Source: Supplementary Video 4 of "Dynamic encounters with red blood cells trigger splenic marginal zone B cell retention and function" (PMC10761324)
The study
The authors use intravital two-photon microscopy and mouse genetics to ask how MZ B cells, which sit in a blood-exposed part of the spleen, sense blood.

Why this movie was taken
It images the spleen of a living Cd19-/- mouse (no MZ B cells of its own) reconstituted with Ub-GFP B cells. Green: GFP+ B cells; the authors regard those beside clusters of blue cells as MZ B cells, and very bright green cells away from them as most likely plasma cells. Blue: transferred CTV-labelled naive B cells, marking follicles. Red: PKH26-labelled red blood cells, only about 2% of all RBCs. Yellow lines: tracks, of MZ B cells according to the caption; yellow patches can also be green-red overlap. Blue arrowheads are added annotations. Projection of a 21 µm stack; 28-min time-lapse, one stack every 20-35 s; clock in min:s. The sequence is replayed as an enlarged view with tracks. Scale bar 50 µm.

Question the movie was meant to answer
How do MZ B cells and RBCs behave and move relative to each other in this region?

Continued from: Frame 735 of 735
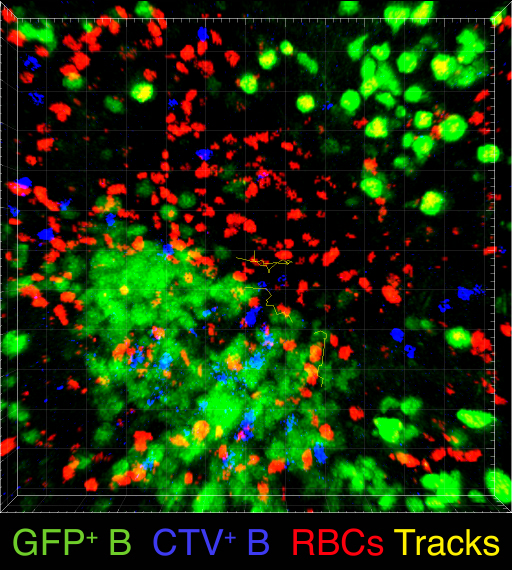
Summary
In the spleen generally, red cells leave open-ended arterioles and percolate past resident cells before re-entering sinuses. This movie fits that design. PKH26+ cells surround a follicle of dim GFP+ B cells with a CTV+ core from 0:14 and are rearranged between scans throughout the 28 min: after 28 s about a third of their area outside the bright cells is still occupied, against about four fifths for the very bright outer GFP+ cells, probably plasma cells, which largely hold position. The follicle's left flank is sparser by 18-22 min, and two denser lobes stand out by 28 min, through crawling, perhaps with some depth change.

The enlarged replay (frames 137-735) shows no clock, but its red-cell patterns match the first showing in order from about 3:47 to 28:08, at uneven speed. In it, one candidate MZ B cell crawls about 27 µm out from the follicle's edge (3:47-6:37), pauses in red cell-rich space until about 8:15, and returns by about 11:20 (frames 137-457). A second crawls about 26 µm along the right lobe (about 9:42-13:00, frames 345-507), and a third about 23 µm down the right flank (about 17:30-20:50, frames 531-689). The outer cells drift only a few micrometres over the whole recording, which favours active crawling, probably integrin-dependent, over tissue drift. After the third track ends, the replay runs quickly to the same end as the first showing and adds no independent events.

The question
The movie answers it partly. Candidate MZ B cells crawl along the follicle's border at roughly 7-10 µm/min in plane, pausing and sometimes reversing, while red cells pass on a much faster timescale and are not seen to carry them along. The first cell's excursion, pause and return show this best: frame 201 catches the way out, frame 263 the pause, frame 407 the return; frame 633 shows the third cell beside passing red cells. Each B cell is therefore exposed to many red cells in turn. Red cells overlap or abut the tracked cells in one to about three successive scans (frames 413-457, 637-687), so encounters look brief. Contact, adhesion and sensing are not shown: overlap in a 21 µm projection can be chance, about 98% of red cells are unlabelled, scans are many seconds apart, only three paths are drawn, and MZ identity rests on location.

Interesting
First, thin, often parallel streaks recur in the follicle's core (frames 9, 315, 633), whereas red cells outside look compact. An arteriolar branch may carry fast flow through the follicle before blood slows outside. I am fairly confident of fast flow, less of vessel type. Intravenous dextran, an endothelial label and line scans would test it.

Second, the first tracked cell turns back without being seen to enter the follicle, and the other two keep to the border. MZ B cells may patrol the border between full shuttling trips, which from other work need CXCR5 for entry and S1P signals for exit [PMC5741619]. Confidence is low, from three cells tracked for about 3-8 min. Longer tracking with a definitive MZ marker, with and without S1P receptor or CXCR5 blockade, would test it.

Third, several round bright outer cells keep PKH26 overlap through red cell exchanges, while the elongated lower-right cell gains and loses it. Held red-cell material, engulfment by a neighbouring macrophage or bleed-through could explain the persistent signal. Confidence is low. Single-slice imaging, unlabelled-red-cell controls and sorting the GFP+ cells for PKH26 would separate these.

